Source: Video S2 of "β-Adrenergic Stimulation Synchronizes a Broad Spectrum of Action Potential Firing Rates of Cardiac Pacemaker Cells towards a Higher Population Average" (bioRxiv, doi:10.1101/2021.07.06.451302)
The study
The authors enzymatically isolate single sinoatrial node cells from the hearts of male Hartley guinea pigs and image calcium in each cell before and during β-adrenergic receptor stimulation, to examine how responses compare across many cells.

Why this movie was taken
It is the stimulated half of a before/during pair from one cell (Video S1 is the same cell in the basal state). The cell is perfused with 1 µM isoproterenol, a β-adrenergic agonist; such recordings were made about 5 min after its application began. The cell is loaded with Fluo-4 AM, whose fluorescence (shown in greyscale) is brighter when cytosolic calcium rises. Single panel, 2D camera imaging, 63x oil lens, 35 °C. Sampling was 100 frames per second; 368 frames cover 3.67 s. No clock or scale bar is printed; camera and lens details imply roughly 0.25 µm per pixel if there is no other magnification. The paper does not identify the other bright objects in the field.

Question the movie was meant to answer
How does calcium in this cell behave over time and space during β-adrenergic stimulation?

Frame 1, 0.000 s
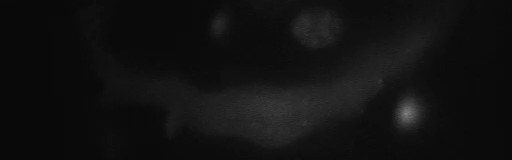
The long, curved, tapering cell is a single sinoatrial node pacemaker cell, which can fire without a nerve or neighbour to trigger it. From other work, two coupled processes drive each beat. Membrane channels such as HCN and L- and T-type calcium channels depolarise the cell between beats, while ryanodine receptors on the sarcoplasmic reticulum (SR) release small local puffs of calcium. The sodium-calcium exchanger extrudes that calcium and carries inward current, hastening threshold. The action potential then opens L-type channels and triggers cell-wide release, after which SERCA and the exchanger clear the cytosol. Isoproterenol raises cAMP and PKA activity, which should speed SR refilling and make local releases larger, earlier and better synchronised. The movie tests whether this cell responds that way.

At this moment Fluo-4 is fairly even along the body, with no wave or obvious release site. The signal is dim, but one frame has no baseline to compare with, so it cannot show whether calcium is low, still decaying after a beat, or steady in a silent cell. The slightly brighter middle may reflect cell thickness, and faint specks along one edge could be release sites or fixed dye. The separate round objects are unidentified, possibly debris or dead or rounded cells.

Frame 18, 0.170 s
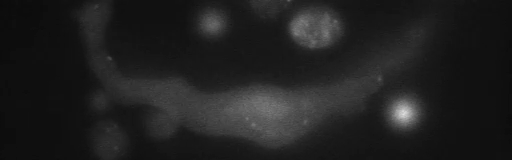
The pacemaker cell is releasing calcium locally, with no cell-wide transient yet. From about 0.020 s a patch brightens along the concave edge of the thick middle and seems to shift several micrometres along the body, merging into a broad glow by 0.080 s. A second patch, roughly 7 µm long, grows at the convex edge from 0.080 s, is brightest at 0.110 s and is gone by 0.140 s. Both are larger than a typical single spark, so neighbouring ryanodine-receptor clusters probably recruited one another; in other guinea-pig pacemaker cells local releases average about 6 µm (PMC5612473). Uptake by SERCA, extrusion by the exchanger and diffusion could end such events. Under isoproterenol these may be diastolic releases, but without voltage the beat phase is unknown.

The overall brightening is not good evidence of a transient, because the separate round objects brighten too, suggesting an illumination or video start-up effect. The lasting central glow probably reflects the nucleus or thickness, and the persistent specks look like trapped dye.

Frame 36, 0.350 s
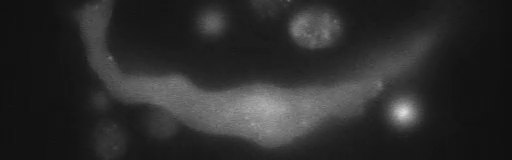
The pacemaker cell now fires a cell-wide calcium transient, preceded by about 70 ms of local release. At 0.190 s a patch appears on the concave edge beside the thick middle, and by 0.220 s it has spread over nearly 20 µm, as a smaller patch starts on the opposite, convex edge about 25 µm away. Between 0.250 and 0.270 s the body and both arms brighten almost together, and the transient is brightest near 0.280 s. A calcium wave, typically about 100 µm/s in cardiac cells, would cover only a few micrometres in that time, so an action potential probably opened L-type channels along the cell and triggered SR release. Exchanger current from the earlier patch may have helped reach threshold, although without voltage this is not shown.

The round objects barely change, confirming a real calcium rise and supporting the earlier patches as diastolic. Both arms draw inward just after the calcium peak and return by about 0.350 s, probably a weak contraction. Calcium has fallen markedly by then but stays above its pre-beat level, consistent with SERCA, sped up by PKA acting on phospholamban, and the exchanger still clearing it. The brighter centre could be thickness or slower nuclear clearance.

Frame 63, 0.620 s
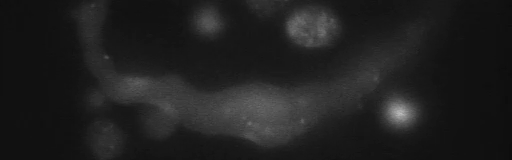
The pacemaker cell clears most of its calcium transient, releases calcium once during that clearance, and then begins releasing it again in diastole. SERCA and the sodium-calcium exchanger probably do most of the clearing. Fluo-4 falls steeply, pauses near 0.400 s, then sinks to a low level by about 0.590 s. During the pause, at 0.390-0.430 s, the concave-edge site that led the beat flares again and spreads several micrometres toward the adjoining arm before fading. Calcium rises there while the rest of the cell is falling or level, so this is late SR release and not just slower removal. It comes only about 0.13 s after the upstroke, so some ryanodine receptors recover quickly.

At 0.590 s a new patch starts near the bend of one arm and is roughly 10 µm long by 0.610 s, with weaker signals along the convex edge and in the other arm by 0.620 s. Some SR regions have therefore probably refilled again, as PKA-stimulated SERCA would favour. The site differs from those before the last beat; whether this release helps trigger the next one is not yet visible.

The central glow flattens late, suggesting slow nuclear clearance as well as thickness. The persistent specks still fit trapped dye.

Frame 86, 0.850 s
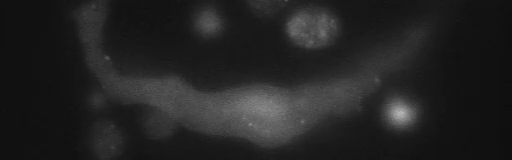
The pacemaker cell fires a second cell-wide calcium transient, peaking near 0.680 s, about 0.4 s after the first, or roughly 2.5 beats per second. The arm patch began about 70 ms before the upstroke, so its exchanger current could have aided threshold. By 0.660 s the whole body is bright, most strongly at the convex edge of the middle, about 40 µm from that patch. The arms and body rise within about 10 ms of each other, far too fast for a calcium wave, so an action potential probably triggered release throughout.

Just after the peak, both arms draw inward briefly and one comes into sharper focus, then they mostly return by 0.740 s. This is probably a weak contraction as calcium activates sparse myofilaments.

Calcium falls steeply until about 0.770 s, pauses near 0.800 s, then falls again. At 0.830-0.840 s, during or just after the pause, a small release flickers at the nucleus's edge and does not spread, about 0.17 s after the upstroke, much as a release followed the first beat. The central oval is not brighter than its surroundings during the upstroke but stands out during decay, favouring slow nuclear exchange over thickness alone.

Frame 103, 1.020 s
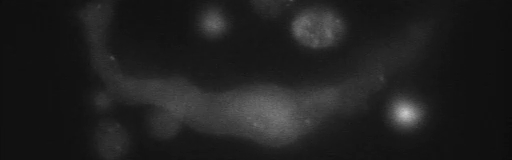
The pacemaker cell finishes clearing its second transient, then starts releasing calcium locally again. Fluo-4 declines slowly along the body and arms until about 0.990 s, as SERCA and the exchanger probably remove the remaining calcium. The central oval fades almost to the level of its surroundings, as expected if the nucleus equilibrates late.

From 1.010 s calcium rises in the thick middle, toward its convex side and off-centre from the fading oval, so this is new release rather than lingering nuclear signal. By 1.020 s two smaller patches have joined it, one at the shoulder of one arm and one where the other arm begins, nearly 40 µm apart. The outer arms stay dim. Three sites firing within about 10 ms cannot be linked by a wave, so separate groups of ryanodine-receptor clusters probably fired together.

This release returns about 0.35 s after the last upstroke, nearly the same delay as the arm release in the previous cycle, but at different sites. SR refilling and receptor recovery may help set that delay, although the small releases during decay show that some clusters are ready much sooner. It could also be the first part of an action-potential-triggered transient.

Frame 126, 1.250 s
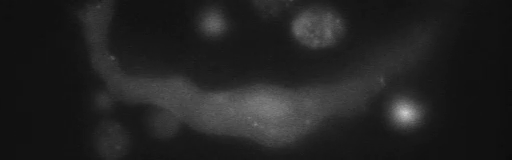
The pacemaker cell fires a third cell-wide calcium transient and has cleared most of it by 1.250 s. The release at 1.010-1.020 s came about 40 ms before the upstroke near 1.050 s. It could have helped reach threshold through the exchanger, or been the start of triggered release. Calcium peaks near 1.070 s, roughly 0.4 s after the last peak, so the rhythm is nearly unchanged while the early release sites differ.

At 1.060 s the central oval is darker than the cytosol around it; it fills in by 1.100 s, then outlasts its surroundings. This reversal strongly supports a nucleus that gains and loses calcium late, as nuclei do in other heart cells (PMC6373492).

The cell bends and shortens at 1.100 s, then mostly relaxes by 1.150 s, so contraction follows the calcium rise. One arm's tip fades mainly because it moves out of focus. Calcium drops steeply by 1.140 s, then slowly. During this slow phase several small releases fire and fade: at the concave edge at 1.190-1.210 s, at the nucleus's edge and the convex side at 1.210-1.220 s, and toward the shoulder at 1.240-1.250 s. None spreads across the cell, so neighbouring clusters are probably not yet ready.

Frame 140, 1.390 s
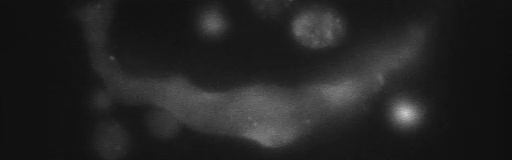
The pacemaker cell finishes clearing its third transient, then begins releasing calcium at several sites, well before the next upstroke would be due at the recent 0.4 s rhythm, near 1.46 s. Slow clearance continues until about 1.320 s. By 1.340 s, the outer part of a tapering arm brightens faintly. By 1.370 s, a stronger patch appears closer to the cell body, with weaker signals at both edges of the thick middle.

By 1.390 s, the arm's bright zone has moved several micrometres toward the middle, the convex edge flares, and the adjoining body rises while the other arm stays dim. The shift is faster than a typical cardiac calcium wave, so neighbouring ryanodine-receptor clusters probably fired in quick succession. Release at distant sites could reflect independent recovery of SR regions or a shared electrical trigger.

The arm leads by at least 30 ms this cycle, favouring diastolic release that could hasten threshold through exchanger current, although triggered release may already contribute by 1.390 s.

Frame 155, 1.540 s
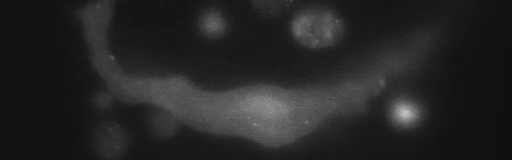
The pacemaker cell fires a fourth cell-wide calcium transient and clears most of it. By 1.420 s the opposite arm, still dim 30 ms earlier and roughly 90 µm along the cell from the early arm release, is bright along its length. Only an action potential plausibly recruits SR release that fast. The upstroke came about 0.35 s after the third, some 50 ms ahead of the 0.4 s rhythm. The early arm release led it by about 80 ms and began only 0.27 s after the third upstroke, earlier than in the two previous cycles, so it may have hastened threshold through exchanger current, but one short cycle cannot show cause.

The nucleus again lags: it is darker than the surrounding cytosol at 1.420 s, fills by 1.440-1.460 s, and remains brighter through 1.540 s. The releasing arm looks weaker during the transient, perhaps from partly depleted SR, but it also blurs as contraction moves it out of focus, then largely returns by 1.540 s. Calcium falls steeply until about 1.490 s, then slowly, with no clear new local release.

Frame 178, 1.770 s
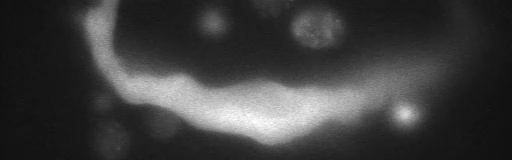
The pacemaker cell sends a calcium wave along its body, then fires a fifth cell-wide transient. Release starts faintly in the inner part of one arm at 1.560 s, while the rest of the cell is still clearing calcium. It passes along the concave edge of the thick middle at 1.640-1.690 s and reaches the far side by about 1.700 s, covering roughly 25 µm at about 200 µm/s if the estimated scale holds, with calcium falling again behind the front. That is fast for a cardiac wave; PKA-sensitised ryanodine receptors and a well-filled SR could help each cluster recruit the next.

By 1.730 s release has turned across to the convex edge, a separate patch rises near the opposite arm's bend, and by 1.760 s both arms are recruited, so an action potential has probably fired. The interval stays near 0.35 s, as in the cycle before. The wave's exchanger current may have advanced threshold, but this remains correlation.

The wave began only about 0.16 s after the last upstroke, at the same early stage of decay as the small releases that died out in earlier cycles. This time the release kept recruiting neighbours, so what differs between cycles is probably how ready the neighbouring clusters are.

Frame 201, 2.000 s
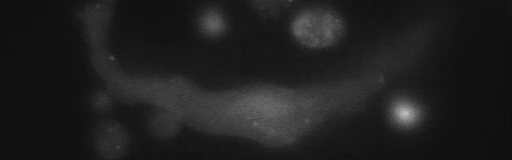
The pacemaker cell contracts, then clears most of its fifth calcium transient, with small local releases that fail to spread. Cytosolic calcium has already fallen at 1.810 s while the cell is still shortened and one arm is pulled and blurred. The arm returns by about 1.850 s, so myofilament force outlasts the calcium peak. Fluo-4 drops steeply until about 1.850 s, then slowly through 2.000 s, as SERCA and the exchanger probably continue removal. The nucleus again lags: darker than the calcium-rich convex side at 1.770 s, nearly level at 1.810 s, then brighter than the cytosol while fading.

At 1.870-1.890 s calcium rises along the concave edge beside the nucleus, then at 1.910-1.920 s at the convex side of the middle, while the rest of the cell keeps dimming. Both fade by 1.930 s. They come 0.12-0.17 s after the upstroke, the same delay at which a wave took off last cycle, but here they stay local.

The cell is then nearly quiet until about 0.25 s after the upstroke. The wave and transient together may have left the SR less full or neighbouring ryanodine receptors still recovering, though chance variation could also explain why these releases did not travel.

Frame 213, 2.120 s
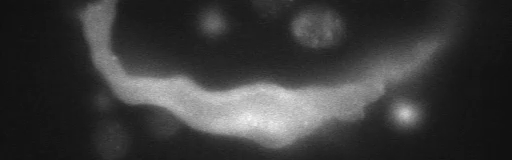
The pacemaker cell starts a local calcium wave that spreads both ways, then fires a sixth cell-wide transient. From 2.010 s a small spot of calcium release appears near the convex tip of the thick middle, while the rest of the cell is still slowly clearing. It strengthens at 2.040 s and widens along that edge through 2.080 s. By 2.100 s, two bright lobes have moved apart while the tip between them dims, as expected if ryanodine-receptor clusters recruit their neighbours and the origin then shuts off. Each front travels at roughly 200-250 µm/s, close to the previous wave's speed.

Other patches rise in one arm and near the other arm's bend by 2.090-2.100 s, and at 2.120 s both arms are bright, so an action potential has probably fired. The nucleus again looks slightly darker than the surrounding cytosol.

The interval remains about 0.36 s, although release led by only about 0.10 s, versus 0.19 s last cycle. A longer head start therefore does not by itself shorten the cycle much; release size near threshold or membrane currents may matter more.

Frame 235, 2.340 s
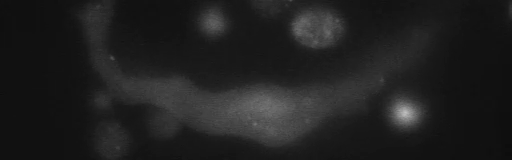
The pacemaker cell contracts and clears most of its sixth transient, while a local release travels along its convex side and dies out. At 2.160 s calcium is still high, most strongly beside the nucleus toward one arm, perhaps from late release; both arms are drawn inward, then return by 2.190 s. Calcium falls steeply until about 2.230 s, then slowly through 2.340 s as SERCA and the exchanger probably continue removal. The nucleus again fills late and outlasts the cytosol.

At 2.230-2.240 s, about 0.12 s after the upstroke, calcium rises on the convex side a few micrometres from where the last wave began. The release passes the convex tip by 2.270 s, appears further along that edge at 2.280-2.290 s, and fades on the far side by 2.310 s. It covers about 20 µm in 80 ms, close to 280 µm/s, in steps rather than as a smooth front, as if it jumped between clusters that were ready and skipped others still refractory or poorly filled. It weakens as it goes, and no upstroke follows by 2.340 s, so a local release does not by itself guarantee a beat; its exchanger current was probably too small, too early, or both.

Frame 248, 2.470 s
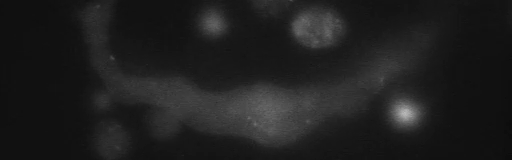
The pacemaker cell spends most of this interval in a quiet diastole, broken by one tiny release, and begins releasing calcium locally again at the end. Fluo-4 sinks slowly along the body and arms until about 2.430 s, as SERCA and the exchanger probably remove the last of the sixth transient. A spot only about 3 µm across flickers near one shoulder at 2.390 s. The nucleus fades nearly to the level of the cytosol by 2.450 s, again finishing late.

From 2.440 s one arm brightens, and the rise grows and widens there through 2.470 s. By 2.460-2.470 s calcium also rises between the nucleus and the convex tip, and weakly at the opposite shoulder. These sites are too far apart for a wave to link them, so SR regions recovering at similar times, or an early shared electrical trigger, could explain them; the arm's 20 ms start favours diastolic release there.

Release resumes about 0.33 s after the last upstroke, later than before the two previous beats, and no cell-wide transient has appeared by 0.36 s, so this cycle is at least as long as they were. The failed wave therefore did not visibly advance the beat; it may even have delayed local SR recovery.

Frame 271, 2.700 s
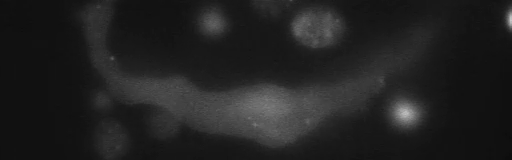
The pacemaker cell fires a seventh cell-wide transient, then clears most of it. The arm release that began at 2.440 s came about 60 ms before the upstroke at 2.500 s; between 2.470 and 2.490 s patches in the middle, the shoulder and the arm grew and merged, so late diastolic release may have run into triggered release. The interval is about 0.39 s, longer than the two before it. Release resumed late in this cycle, about 0.33 s after the last upstroke, which fits a later push from exchanger current without proving it. Across seven beats the cell averages roughly 2.7 per second.

At 2.510 s the nucleus is darker than the cytosol, and release is strongest beside it toward the convex edge. The nucleus fills by 2.550 s, as contraction draws one arm sharply inward, and outlasts the cytosol to 2.700 s.

Calcium drops steeply by 2.580 s, then more slowly. At 2.650-2.690 s a small release shifts a few micrometres along the concave edge, and another appears at the convex tip, while the rest of the cell dims. They come about 0.15 s after the upstroke, as after earlier beats, and again neither spreads across the cell.

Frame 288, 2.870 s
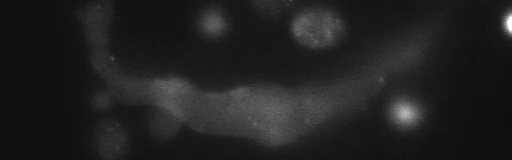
The pacemaker cell passes through a quiet diastole, then releases calcium first in one arm and later at several other sites. Fluo-4 sinks slowly along the body as SERCA and the exchanger probably finish clearance, and the nucleus, last to empty, fades toward the level of the cytosol. From 2.800 s calcium rises faintly in one arm, and the rise moves outward toward its tip, about 10 µm in 60 ms. That is roughly 170 µm/s, within reach of a calcium wave passed between neighbouring ryanodine-receptor clusters, although the arm is out of focus.

From 2.850 s the shoulder where the opposite arm joins the body and the concave edge of the middle begin to brighten, and by 2.870 s the shoulder flares across its width and the convex tip joins in. The outer part of the flaring arm stays dim. The shoulder lies about 60 µm from the early arm release, too far for that wave to have triggered it, so the later sites reflect either regions recovering together or the uneven start of action-potential-triggered release.

Release resumes about 0.30 s after the last upstroke, and the leading site has changed to the arm's outward-moving release.

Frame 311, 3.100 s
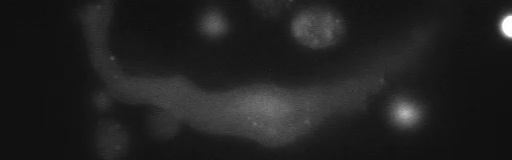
The pacemaker cell fires an eighth cell-wide transient, contracts, and clears most of the calcium. By 2.910 s both arms and the body are bright, including the outer arm that was dim 40 ms earlier, so an action potential probably followed or overlapped the scattered releases. The interval is about 0.39 s, longer than the 0.35-0.36 s cycles at 1.400, 1.750 and 2.110 s, even though arm release led this upstroke by about 90 ms. A long lead is therefore not enough to make a cycle short. What differs is when release resumed: about 0.30 s after the previous upstroke here, but 0.16-0.27 s before those shorter cycles. This fits local calcium helping to set cycle length through exchanger current, though it does not prove it.

At 2.910 s the nucleus shows as a darker oval; it fills by 2.950 s, while one arm is still drawn inward, then outlasts the cytosol. The arm relaxes by 2.980 s.

Calcium falls steeply until about 2.980 s, then slowly. A faint rise at the shoulder near 3.030 s fades within about 20 ms; apart from this, no new release stands out.

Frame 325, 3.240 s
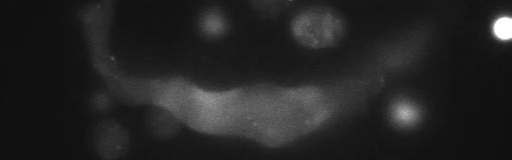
The pacemaker cell ends a quiet diastole with local releases, then recruits most of its thick middle within about 70 ms. Slow clearance, probably by SERCA and the exchanger, continues until about 3.150 s. At 3.170 s calcium rises at the shoulder where one arm joins the body, and it is stronger at 3.190 s. By then a fainter rise has started on the far side of the middle, roughly 30 µm away, and by 3.200 s a compact patch stands at the concave edge about 12 µm from the first. The three stay separate at first, and the far one lies beyond reach of a wave in 20 ms, so they probably fired independently. By 3.220 s the shoulder and concave patches have merged.

By 3.240 s release spans the body's width, the far side of the middle is bright and the nucleus no longer stands out. The outer shoulder-side arm is still dim, while the opposite arm rises faintly along its outer part. This patchiness fits either merging local releases or the start of an action-potential-triggered transient. The first release came about 0.28 s after the last upstroke, somewhat sooner than in the cycle before.

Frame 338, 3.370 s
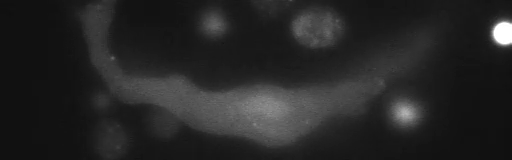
The pacemaker cell fires a ninth cell-wide calcium transient, contracts and clears most of the calcium. Both arms, still dim at 3.240 s, are bright by 3.260 s; recruiting SR release across about 100 µm of cell in 20 ms implies an action potential. The interval was about 0.36 s, against 0.39 s for the cycle before. Local release led both upstrokes by about the same time, 0.08-0.09 s, so the length of the lead does not explain the difference; release simply resumed sooner after the previous beat, 0.28 s against 0.30 s. That again fits exchanger current hastening threshold, without proving it. Nine beats now average about 2.7 per second.

Calcium peaks near 3.270 s, but contraction peaks later: both arms are most displaced near 3.300 s, and the bright sphere near one arm's tip shifts about 3 µm by 3.310 s while other round objects stay put, so it is probably attached to, or moved by, that arm. By 3.370 s the arms have returned but the sphere only partly, which may be drift rather than slow relaxation.

The nucleus, slightly darker at 3.260 s, outlasts the cytosol from 3.330 s. Clearance then slows, with no clear new local release.

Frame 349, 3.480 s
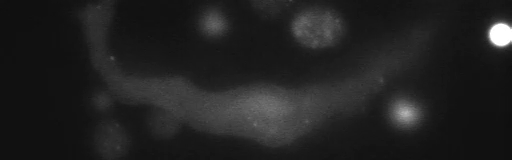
The pacemaker cell keeps clearing its ninth transient, with several small local releases that fail to take over the cell. Fluo-4 falls slowly along the body and arms, as SERCA and the exchanger probably continue removal. At 3.400-3.430 s, calcium rises most clearly at the nucleus's edge, over roughly 7 µm, with weaker spots toward the convex side and one shoulder, then fades by 3.440 s without moving fronts. Uneven nuclear clearance alone would not explain a brief reversal.

At 3.420 s a separate faint rise appears in the outer part of one arm and moves inward several micrometres by 3.460 s, at roughly 180 µm/s, before dying out. This looks like a small wave, although the arm is out of focus.

Both come about 0.15-0.2 s after the upstroke, close to the delays of the failed wave at 2.230 s and the spreading wave at 1.560 s. Some ryanodine-receptor clusters have therefore probably recovered by then; whether a release spreads may depend on the readiness of their neighbours. The cell is quiet again by 3.480 s.

The bright sphere drifts another micrometre or so without a matching movement of the arm, so its position alone is not a secure measure of relaxation.

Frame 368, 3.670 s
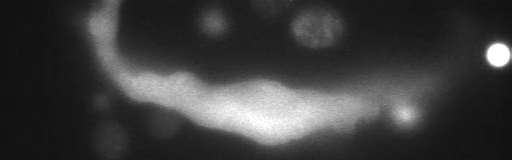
The pacemaker cell finishes its diastole with a local release at the concave edge, then fires a tenth cell-wide calcium transient and contracts. A small spot on the far side of the middle flickers at 3.540 s. The leading patch appears at 3.580 s and is about 18 µm long by 3.610 s, probably as neighbouring ryanodine-receptor clusters recruit one another, while a second patch starts near the other arm about 25 µm away. By 3.640-3.650 s both arms are bright, too fast for a wave, so an action potential probably fired. The nucleus is slightly darker than the cytosol, again lagging. At 3.670 s calcium is near its peak, strongest toward the convex side, and one arm is pulled and blurred.

The bright sphere jumps about 4 µm with this contraction after slow drift, so that arm probably moves it.

The interval is about 0.39 s; the failed releases near 3.420 s did not shorten it. Ten beats average roughly 2.7 per second. Release resumed 0.3 s or more after the previous upstroke in the cycles of 0.39-0.40 s, and sooner in those of 0.35-0.36 s, although the early sites kept changing. This fits local release helping electrically paced beats, but the effect of isoproterenol needs the basal recording.

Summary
The pacemaker cell couples a membrane clock to calcium release from the sarcoplasmic reticulum (SR). From other work, ryanodine receptors release calcium locally in diastole, and exchanger current helps bring the membrane to threshold. The action potential then triggers cell-wide release, which SERCA and the exchanger clear.

Here the cell fired ten cell-wide transients, peaking near 0.28, 0.68, 1.07, 1.42, 1.77, 2.13, 2.52, 2.91, 3.27 and 3.66 s, roughly 2.7 per second, at intervals of 0.35-0.40 s. Body and arms rose within about 10 ms of each other, so action potentials probably paced them. Local release preceded every upstroke, by about 0.04-0.19 s and at changing sites: the concave edge from 0.190 s, one arm from 0.590 s, the other arm from 1.330, 2.440 and 2.800 s, a travelling wave from 1.560 s, a two-way wave from 2.010 s, and others. The last 20-40 ms before an upstroke could already be triggered release. Calcium fell steeply, paused, then fell slowly, and contraction peaked after calcium.

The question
During isoproterenol, this cell produces rapid, nearly regular, cell-wide calcium transients, preceded by local releases whose site, extent and lead time vary. The movie shows this description clearly: compare the three-site rise at 1.020 s, the quiet, clearing cell at 2.000 s, scattered release at 2.870 s and the tenth transient at 3.670 s. The 1.560-1.770 s sequence best shows early release before a beat.

It answers only partly how local release relates to rate. Where release resumed within 0.28 s of the previous upstroke, the cycle was 0.35-0.36 s; where it took 0.30 s or more, 0.39-0.40 s. This matches the coupling of release delay and cycle length reported in guinea-pig cells (PMC5612473), but the delay is part of the cycle, there are only nine cycles, and voltage was not recorded. Alone, the movie cannot show what isoproterenol changed, or how cells differ. In the basal recording of the same cell (Video S1) transients come about 0.51 s apart, so the cell beats about a third faster here.

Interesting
1. After each beat, 0.12-0.17 s after the upstroke, small releases appeared while the cell was still clearing (for example 0.390, 1.190, 1.880, 2.230, 2.650 and 3.410 s, more faintly at 3.030 s). Only the one at 1.560 s kept spreading and led into the next beat; the one at 2.230 s travelled about 20 µm and died. Neighbouring ryanodine-receptor clusters may still have been refractory, or SR locally depleted. I am confident of most of these releases, less of the cause. Simultaneous SR and cytosolic calcium imaging with voltage recording could test it.

2. A central oval was darker than the cytosol at upstrokes (1.060, 2.910 s), then stayed brighter during decay. It is probably a nucleus filtering beat-to-beat calcium, as in other heart cells (PMC6373492), which could affect gene regulation. I am fairly confident of the lag; a nuclear stain and nucleus-targeted sensor would confirm identity and calibrate it.

3. A bright sphere entered late and jerked with the beats, near 2.93 and 3.30 s and again by 3.670 s, by about 3-4 µm at the last two, on top of a slow drift. It may be tethered to one arm or pushed by it, reporting contraction. I am moderately confident. Blocking contraction with blebbistatin while keeping calcium transients should stop the jerks.

